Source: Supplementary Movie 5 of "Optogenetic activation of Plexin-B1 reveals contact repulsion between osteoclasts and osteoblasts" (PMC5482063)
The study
The authors culture mouse osteoclasts next to osteoblastic cells, film the osteoblastic cells as they migrate, and test what the receptor Plexin-B1 does in their behaviour. Osteoclasts are large multinucleated cells differentiated from primary bone marrow macrophages.

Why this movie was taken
It is the control for the CRISPR knockout experiments. The osteoblastic cells are the mouse line MC3T3-E1 expressing Cas9 alone, to be compared with wild-type cells and with Plexin-B1 knockout clones. The two cell types were seeded in adjacent chambers of a culture insert, which was then lifted to leave a gap they can migrate into. Single panel, phase contrast (10x objective), with no fluorescent marker. The printed clock, read as h:min:s, runs from 00:00:00 to 04:40:00 over 141 frames, about 2 min apart. There is a white scale bar at lower right; its length is not given for this movie. No label in the frames marks which cells are which.

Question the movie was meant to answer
How do osteoblastic cells expressing only Cas9 move and change shape when they are near or touching osteoclasts?

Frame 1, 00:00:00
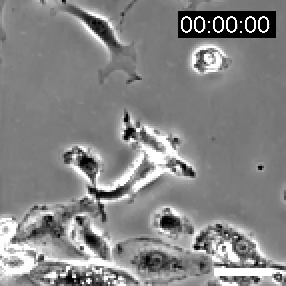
Bone remodelling couples osteoclasts, which resorb bone, to osteoblasts, which rebuild it, and here the two lineages meet on bare substrate in a gap they can both enter. In other work, osteoclasts carry the ligand Semaphorin 4D, and its receptor Plexin-B1 on osteoblasts acts through RhoA [PMC6018527], which governs actomyosin contraction and so can alter protrusion and adhesion. Cas9 alone should leave Plexin-B1 intact, so this control asks how receptor-bearing MC3T3-E1 cells behave near or touching osteoclasts, and whether Cas9 itself disturbs that.

At the start, a spindle-shaped cell on the far side of the gap, probably osteoblastic, is polarized toward the crowd opposite: its thin lamella splits into two prongs facing that way, while a long, narrow process trails behind. The crowd holds broad, flat cells and granular, vacuole-rich ones, probably osteoclasts and their mononuclear precursors, though I cannot count nuclei securely. Between them, a thick, halo-bright, branched mass is stretched on narrow arms, which suggests tension and limited spreading; it may be more than one cell. One arm reaches a small compact cell and the edge of the crowd, so contact may already exist there; its lineage is uncertain. The spindle cell still has open substrate ahead, making it the clearest cell to follow before contact.

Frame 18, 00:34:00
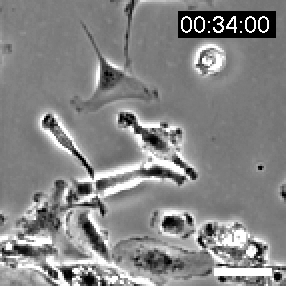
The probable osteoblastic cell is crawling toward the crowd, and by about 22 min its front has nearly stopped advancing. Before that, its split lamella fills in and moves forward, presumably by actin assembly. Later, the cell body keeps catching up, the tail thins, and the front widens into a smooth concave arc between two lateral tips. That shape suggests adhesions holding the corners while actomyosin pulls the edge between them taut. Open substrate still separates it from the neighbours ahead, so the stall needs no contact and may be an ordinary protrusion pause. A thin process from another cell meanwhile nears or touches its rear flank.

The branched mass resolves into two overlapping cells, a granular cell with a knobbed tip and a long cell bridging back to the crowd: a thin strand joins them, then detaches between 22 and 28 min. The compact cell stretches toward open space, its tail still held at the crossing. Beside it, a broad crowd cell draws in its flat margin, leaving finger-like protrusions.

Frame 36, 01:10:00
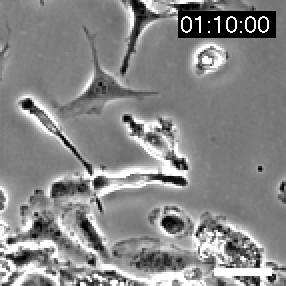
The granular cell reaches out to the probable osteoblastic cell, and both edges then draw apart. Between 38 and 40 min the granular cell's knobbed tip extends to the edge of the lamella, which itself hardly advances, and the two stay almost touching until about 46 min. The tip pulls back by about 48 to 52 min, and the lamella facing it becomes a taut concave edge. By about 1:00 that sheet has withdrawn to a thin arm, while some broad margin persists on the opposite side, so the cell becomes three-armed. Local loss of Rac-driven protrusion with Rho-driven contraction would produce this, and Plexin-B1 signalling is one possible trigger. However, contact is not certain, the granular cell's lineage is unknown, its tip was cycling anyway, and an ordinary protrusion cycle of the osteoblastic cell could look the same. The neighbour behind brings more of its body into view, its process still close to the flank.

The compact cell reaches farther into open space, with a brief recoil near 58 min, while its rear stays anchored at the crossing. Beside it, a strand to the crowd slackens into a curve by 52 min and then largely disappears, suggesting that an attachment released. The bridging cell's crowd-side end meanwhile lengthens and broadens.

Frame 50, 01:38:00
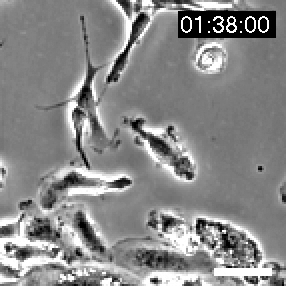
The probable osteoblastic cell rebuilds its front, so the earlier withdrawal was a turn in direction rather than a lasting collapse. By 1:14 a ruffled lamella, presumably Rac-driven, grows from the margin it had kept, while the arm beside the granular cell retracts by 1:20. The compact cell's leading end meets this lamella at about 1:18 to 1:20; it then draws in the stub of its tail beyond the crossing, keeping the tail's tip anchored beside the bridging cell. Its body slides against the osteoblastic cell, leaving its outer arm as a thin fibre by 1:34. That cell narrows on the contacted side but does not retreat: its front keeps extending between the two neighbours and forks near the granular cell at 1:38. Contact therefore steers or confines protrusion without stopping it. Plexin-B1 signalling could do this, but so could simple crowding, and the compact cell's lineage remains unknown.

The neighbour behind appears to touch the flank, then stays linked by a thin strand, suggesting persistent adhesion. The bridging cell steadily retracts its gap-side end while broadening toward the crowd, like a migrating cell withdrawing its rear.

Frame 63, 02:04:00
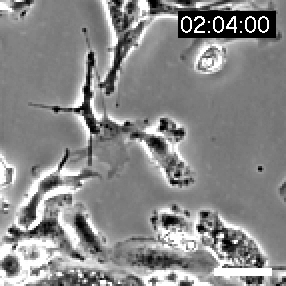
The probable osteoblastic cell now makes a close, apparently direct contact with the granular cell, and it spreads rather than recoils. Its ruffled lamella meets the granular cell's knobbed tip by about 1:46, then fans into the space beside it, and a bridge is evident at 2:00 to 2:04. Protrusion, probably Rac-driven, thus outlasts this contact. If the granular cell is osteoclastic, this argues against immediate whole-cell collapse, though it does not exclude local Plexin-B1 signalling.

Behind the lamella, the compact cell appears to climb along its neighbour. From 1:44 it sends a dense arm up the osteoblastic trailing process, keeps its old tail as a forward-pointing spike, and from 1:54 thickens the fibre left by its outer arm. By 2:00 to 2:04 the osteoblastic nucleus and a thin rear thread lie beside this dense body, so two cells are a better reading than contraction of one rear, although their overlap at 1:40 to 1:52 hides the boundary.

The bridging cell retracts its gap-side end until about 1:52, then splays it and sends out a second projection that reaches the lamella by 2:00. By 2:04 this projection is a thin, straight spike while the body has shifted toward the crowd, suggesting an adhesion under tension.

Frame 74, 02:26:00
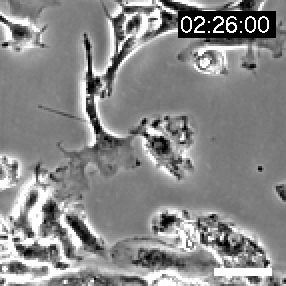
The probable osteoblastic cell now joins the crowd lamella to lamella. From about 2:16 a crowd cell beside the bridging cell, probably the broad one that earlier drew in its margin, pushes out a thin sheet with a dense, ruffled edge, as expected of Rac-driven actin assembly. The osteoblastic lamella spreads toward it, and by 2:26 the sheets touch or overlap with no clear boundary. Neither has visibly recoiled, but the contact is only minutes old. Before this, the bridging cell's spike shortens and disappears, so its tension probably ended in release.

The granular cell keeps its bridge to the lamella while ruffling mainly on its far side, perhaps because contact suppresses protrusion locally.

Behind the lamella, the dense cell, most likely the compact one, straightens along the osteoblastic trailing process. Its side arm withdraws by 2:16, leaving a thin straight strand, probably a retraction fibre, and its forward-pointing spike also goes. From about 2:12 it touches the tip of the neighbour behind, and its dense material thickens there by 2:24. It thus uses the osteoblastic cell as a path without visibly repelling it.

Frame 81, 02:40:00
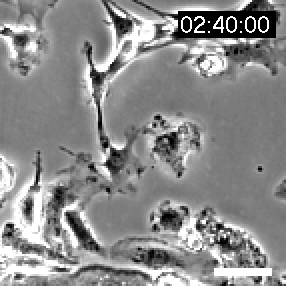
The crowd cell and the probable osteoblastic cell now respond unequally to their contact. The crowd cell keeps pushing, rounding its sheet into a ruffled fan by 2:28 and moving its dense body forward into it. The osteoblastic cell breaks its broad front into spikes by 2:30 and reduces the contacted side to a thin arm by 2:36, leaving a bright concave edge at 2:40. Rho-driven contraction with local loss of Rac activity fits this partial withdrawal, and Plexin-B1 could supply the signal if the crowd cell is osteoclastic, which remains unproven; contact inhibition between any two cells would look similar.

The osteoblastic cell does not flee. Its body still advances toward the crowd and it ruffles on its open side until about 2:38, while the arm toward the granular cell persists.

The dense cell, probably the compact one, gathers its bulk at the tip of the neighbour behind and ruffles there, drawing out a thinning strand that still reaches the osteoblastic body. That strand may be its own rear, the osteoblastic tail, or both side by side, so how far it resists the osteoblastic advance is uncertain. The retraction fibre is gone by 2:36.

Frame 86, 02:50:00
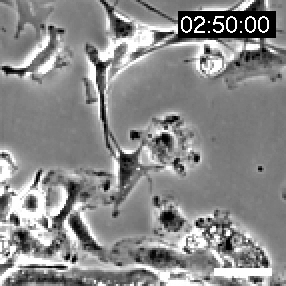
The probable osteoblastic cell now withdraws most of its broad front, yet holds its place between its neighbours. A thin strand to the crowd cell persists at 2:42 and then shortens away. By 2:50 the contacted side is a smooth, taut edge, and the front tapers to a single prong. Local Rho-driven contraction fits this, as before, but does not separate Plexin-B1 signalling from ordinary contact inhibition.

The crowd cell, by contrast, keeps ruffling up against that edge with at most a narrow gap, while its rear hollows into a smooth arc, as if that margin is being pulled in.

Protrusion shifts toward the granular cell. By 2:48 a second arm of the osteoblastic cell reaches it and persists, and the granular cell pushes out a knob beside the first arm, so attachment there outlasts the retraction elsewhere.

The rear connection splits into two fine strands near the osteoblastic body from about 2:44 to 2:46. One is probably the dense compact cell's drawn-out rear and the other the osteoblastic cell's own tail, lying side by side and possibly adherent.

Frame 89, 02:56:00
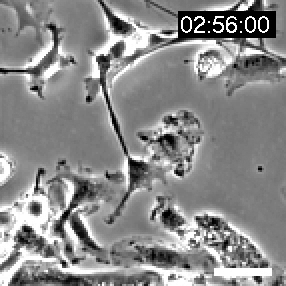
The probable osteoblastic cell now repolarizes away from the crowd cell and toward the granular cell. By 2:52 its two arms on that side are filling in, and by 2:56 they have become a broad, spiky lamella against the granular cell, while its body shifts the same way. Rac-driven actin assembly probably fills the web, with contraction holding the opposite flank smooth. The old front narrows into a longer, knob-tipped process, as if still attached while the body moves off.

Withdrawal from one neighbour alongside spreading onto another argues against a general collapse. Different ligands could explain this, Plexin-B1 signalling among them, but so could earlier contact inhibition leaving the other side free.

The crowd cell's ruffles come and go, yet its thin sheet follows the departing flank, and a finger lies close to it at 2:56. The two rear strands merge into one straight strand, consistent with tension. The granular cell reshapes its ruffles without retreating.

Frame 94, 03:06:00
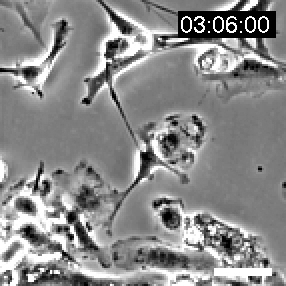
The probable osteoblastic cell loses the new lamella almost as soon as it has built it. The sheet is still broad against the granular cell at 2:58, narrows by 3:00, and by 3:04 is a thin, knob-tipped arm along that cell's edge. The repolarization I described was therefore brief. Local Rac loss with Rho-driven contraction fits this pace. Plexin-B1 could contribute, but the granular cell had been touched for an hour without such a collapse, so simple contact is not a sufficient trigger.

The body meanwhile shifts away from the crowd and back toward its rear strand, drawing the old front into a longer, curved process whose tip stays put, probably adherent. The rear strand thins and kinks near 3:02, so tension along it is uneven.

The crowd cell spreads into a flatter, ruffled fan that reaches this process by 3:06, still advancing where the osteoblastic cell yields. The granular cell keeps ruffling without moving away; a small sheet beside the rear strand could belong to either cell.

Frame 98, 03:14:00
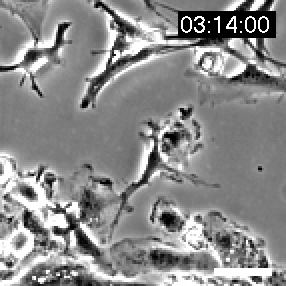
The probable osteoblastic cell loses its last visible link to the neighbour behind: the rear strand is intact at 3:08 and gone by 3:10, faster than the sampling can resolve. Loss of adhesion under tension, or breakage, would do this. The body does not spring toward the crowd, so its other attachments probably share the load.

Freed of the strand, the cell becomes elongated. The small sheet of uncertain ownership now looks continuous with its rear and branches into a ruffled, spiky end, which had begun to form before the release. The process toward the crowd thickens near the body by 3:12 to 3:14, as if cytoplasm is flowing into it, and the arm along the granular cell lengthens into a thin process beyond that cell.

The crowd cell's sheet still meets or overlaps the crowd-facing process, its edge folding into a dense ruffle at 3:14. Sustained contact with either neighbour therefore still permits local protrusion, although no broad lamella has returned.

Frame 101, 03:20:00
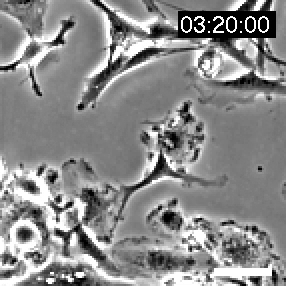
The probable osteoblastic cell gives up its elongated form and gathers into a taut, three-armed body. Its rear still extends beside the granular cell at 3:18, but by 3:20 only a short arm reaches that cell, consistent with actomyosin pulling between anchored tips. Dense knobs remain beside the granular cell, so part of the branched, spiky end I assigned to the osteoblastic rear may have been the granular cell's own ruffles.

Protrusion survives in the arm running past the granular cell: its base thickens and a small fan or hook forms at its tip, probably local Rac-driven actin assembly. The crowd-facing process bends more sharply where the crowd cell's sheet meets it, with its far tip nearly fixed, suggesting adhesion at both places.

The crowd cell loses its dense ruffle near that process by 3:16, then builds a lamella toward open substrate by 3:18 to 3:20. Contact may be redirecting its protrusion too, without separating the cells, so it need not involve osteoblastic Plexin-B1.

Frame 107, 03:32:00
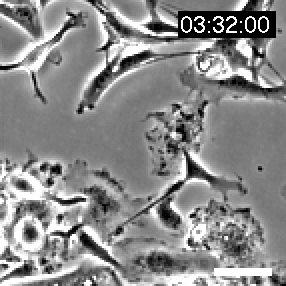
The probable osteoblastic cell now turns its crowd-facing process into a tail and moves off along the granular cell, led by the arm on open substrate. That arm thickens into a lamella with a forked tip, probably through Rac-driven actin assembly. From about 3:28 it drops a fine spike toward a second granular cell at the crowd's edge, whose margin swells upward, and the two meet by 3:30, without collapse so far.

The bent process snaps straight between 3:24 and 3:26, as expected if the adhesion at its bend released while the far tip held. A dense swelling left near the bend then merges toward the body, probably cytoplasm drawn forward by rear contraction. This is net departure from the crowd cell, which fits contact inhibition, with or without Plexin-B1.

Contacts are not simply repulsive, however. A small dark cell loses its ruffles and stretches onto the tail by 3:30. The granular cell spreads a knobbed sheet beside the osteoblastic flank, while its opposite end pushes knobs up to a flat cell across the gap and appears to touch its lamella from about 3:30.

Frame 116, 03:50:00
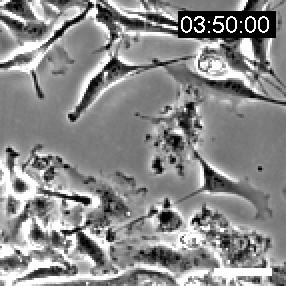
The probable osteoblastic cell commits to leaving the crowd cell, and its polarity now persists. Its spike and the second granular cell form a short bridge until about 3:36; by 3:38 the two have parted, and the osteoblastic front slides on past instead of collapsing. It is narrow until about 3:42, then widens into a lamella over open substrate from 3:44, while the body follows. Rac-driven protrusion in front, with contraction pulling the rear forward, would produce this. The second granular cell is the partner that pulls its margin back, clearly by 3:44, so steering here need not involve osteoblastic Plexin-B1.

The tail thins steadily, and at 3:50 the strand looks interrupted near the small dark cell, suggesting breakage or release there, though a finer thread could escape detection. The piece beyond still reaches its old anchor, perhaps as a retraction fibre. The small dark cell shortens and rounds without following.

The short arm to the first granular cell remains, so departure is selective. That cell loses much of its broad sheet and becomes knobbed and ragged, yet stays against the flat cell across the gap, whose lamella persists and extends beyond the contact.

Within the crowd, a rounded cell begins flattening around 3:40 and another sends projections into the gap.

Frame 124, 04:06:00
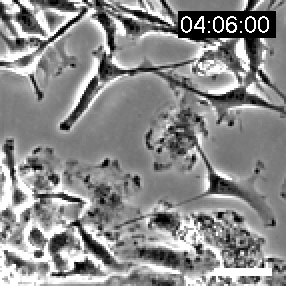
The flat cell across the gap now gives up its broad margins and draws into a spindle, but not as a prompt response to touch. The first granular cell's knobs have lain against its edge for almost half an hour, and as late as 3:52 to 4:00 the flat cell still pushes out a ruffled sheet beside that contact. By 4:04 the lamella adjoining the granular column is a thin process and the newer sheet has shrunk to a short fringe, as Rho-driven contraction with Rac loss would produce. Plexin-B1 is a candidate if this pair is osteoblast and osteoclast, though neither identity is proven, and so long a delay fits an ordinary protrusion cycle or tension from other neighbours as well. The granular cell does not recoil; by 4:06 it spreads a knobbed fan on its free side.

The probable osteoblastic cell also narrows its front from about 3:58 to a knob-tipped arm with a side branch, but over open substrate, so such narrowing needs no clear contact. Its body creeps on, stretching the link to the granular cell into a long arm. The tail now lines up on both sides of the small dark cell, so the break I suspected may only be an overlap.

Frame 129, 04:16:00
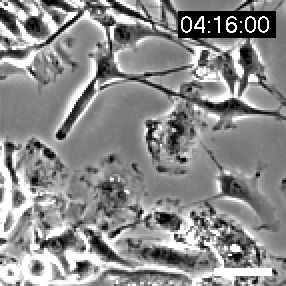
The first granular cell now extends across the spindle cell's process rather than stopping at it. Dense ruffles reach the process by 4:08 to 4:10, and by 4:16 a small sheet lies on its far side, so the granular cell is probably protruding over or under it. The spindle neither recoils nor collapses further: its process straightens and splits away from the strand it had lain against, suggesting tension, while a short forked fringe persists on its free margin. Contact thus leaves both cells attached, and the earlier narrowing looks like a limited response, whether through Plexin-B1 or not.

The probable osteoblastic cell keeps leaving. Its body advances and the knob-tipped front refills into a broader lamella, so that narrowing was a pause. The arm to the granular cell thins to a thread whose attachment is uncertain by 4:16. Its tail darkens beside the small dark cell at 4:12, then fades, perhaps as that cell briefly stretches along it.

In the crowd, two cells become phase-bright and round, through division or detachment.

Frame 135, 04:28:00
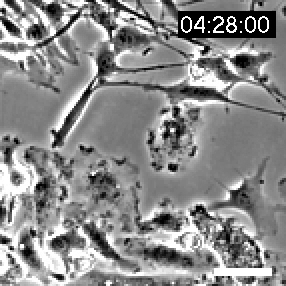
The first granular cell now gives up its hold beyond the spindle cell's process. Its ruffles there are gone by about 4:22, leaving a knobbed tip abutting the near edge. The spindle meanwhile slides toward this contact, loses its free fringe and pulls its leading process straight. That looks more like traction along an adherent process than repulsion, with actomyosin pulling the body forward.

The probable osteoblastic cell's thread to the granular cell is last clear at 4:22 and lost by 4:24, suggesting release or breakage. Its side branch grows into a long arm, the lamella splays, and the tail becomes a short arm by the second granular cell. Losing its rear tethers may free it to protrude in several directions, so its polarity is less persistent than I suggested.

Within the crowd, a granular cell spreads a broad, ruffled sheet into the gap. Nearby, a thick process from the far side nearly touches a crowd lamella by 4:28, without visible collapse so far.

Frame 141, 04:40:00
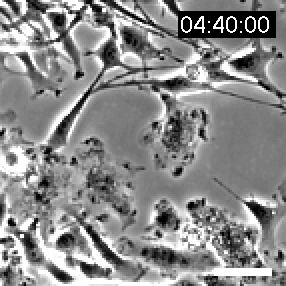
The probable osteoblastic cell now pulls away from the second granular cell. Its short arm still reaches that cell at 4:34 but is gone by 4:36, as the upper arm withdraws too. The body then shifts toward open substrate as a dense, taut wedge, trailing one straight fibre. Rho-driven contraction with adhesion release fits this withdrawal, which could follow contact but also resembles its earlier cycles.

The far-side process behaves differently. Its tip meets the crowd cell's ruffled sheet by about 4:32, then broadens into a foot that stays there at 4:40, so contact need not trigger collapse. The sheet keeps ruffling, though its margin toward the small dark cell draws back by 4:40.

The spindle's body slides on while a tapered neck stretches to the first granular cell, suggesting adhesion under tension, though either cell may own it.

Across this control, touching cells both withdraw and persist. Without identified lineages or the knockout, Plexin-B1's share remains open.

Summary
Osteoblastic cells crawl by extending lamellae, presumably through Rac-driven actin assembly, and pull their rear in by actomyosin contraction; neighbours can bias both. The probable osteoblastic cell I followed advanced into the gap from 0:00 and stalled over open substrate by about 0:22. A granular cell's tip reached its edge, or nearly so, at 0:40 to 0:46, and the facing lamella withdrew by about 1:00. It rebuilt its front from 1:14 and spread against that cell from about 1:46. Meanwhile a compact cell met it at about 1:20 and probably crawled along its trailing process, touching the neighbour behind by about 2:12. After its lamella met a crowd cell's sheet at 2:26, it broke its front into spikes and withdrew most of it by 2:50. A brief lamella against the granular cell collapsed by 3:04, the rear strand went by 3:10, and from about 3:26 to 3:50 it left, touching a second granular cell by a spike at 3:30 to 3:36 on the way. It ended as a taut wedge trailing a fibre at 4:40. The granular and crowd cells mostly kept ruffling and spreading. A far-side flat cell touched from about 3:30 narrowed into a spindle only by about 4:04, and stayed attached. Cell overlap between about 1:38 and 1:52, and the shared rear strand afterwards, make some attributions uncertain.

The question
Partly. Osteoblastic-looking cells expressing Cas9 alone stay motile, and some narrow, retract and redirect after touching probable osteoclastic cells. The best example is contact at 2:26, withdrawal by 2:36 to 2:50, and departure at 3:26 to 3:50; this fits contact repulsion in a cell with intact Plexin-B1. The flat cell is a weak second case, because it kept protruding for almost half an hour of contact before narrowing. Spreading against the granular cell (1:46 to 2:04), continued advance after the spike contact (3:30 to 3:36), a foot held on the crowd's sheet (4:32 to 4:40) and narrowing over open substrate (from 3:58) show that contact is neither sufficient nor necessary. Unmarked lineages and one control field cannot establish Plexin-B1's role or equivalence to wild type.

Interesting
Responses differ between partners: at 2:36 to 2:50 the crowd cell advances while the osteoblastic cell yields, and at 4:08 to 4:16 the granular cell protrudes across the spindle's process. The reverse also occurs: the second granular cell draws back by 3:44 after touching the spike, while the osteoblastic front goes on. Signalling may be mostly one-way, but not always. Moderately sure of the asymmetry in single contacts, not the cause; label the lineages, score both partners per contact, and block Semaphorin 4D.

Protrusion cycles without clear contact: the stall by 0:22 and the narrowing from 3:58, refilled by 4:16, both occur over open substrate. An intrinsic Rac/Rho rhythm could set when a cell is sensitive to contact. Moderately sure; image Rac and RhoA biosensors in isolated cells, then time contacts against their phase.

Rear tethers may limit escape: strands disappear by 3:10 and 4:24, and the bent process snaps straight at 3:24 to 3:26 as the cell leaves. Release may permit repolarization, but could follow from it; the 3:10 loss brought no prompt departure, and that strand may partly have been the compact cell's own rear. Tentative; cut tethers by laser and measure traction.

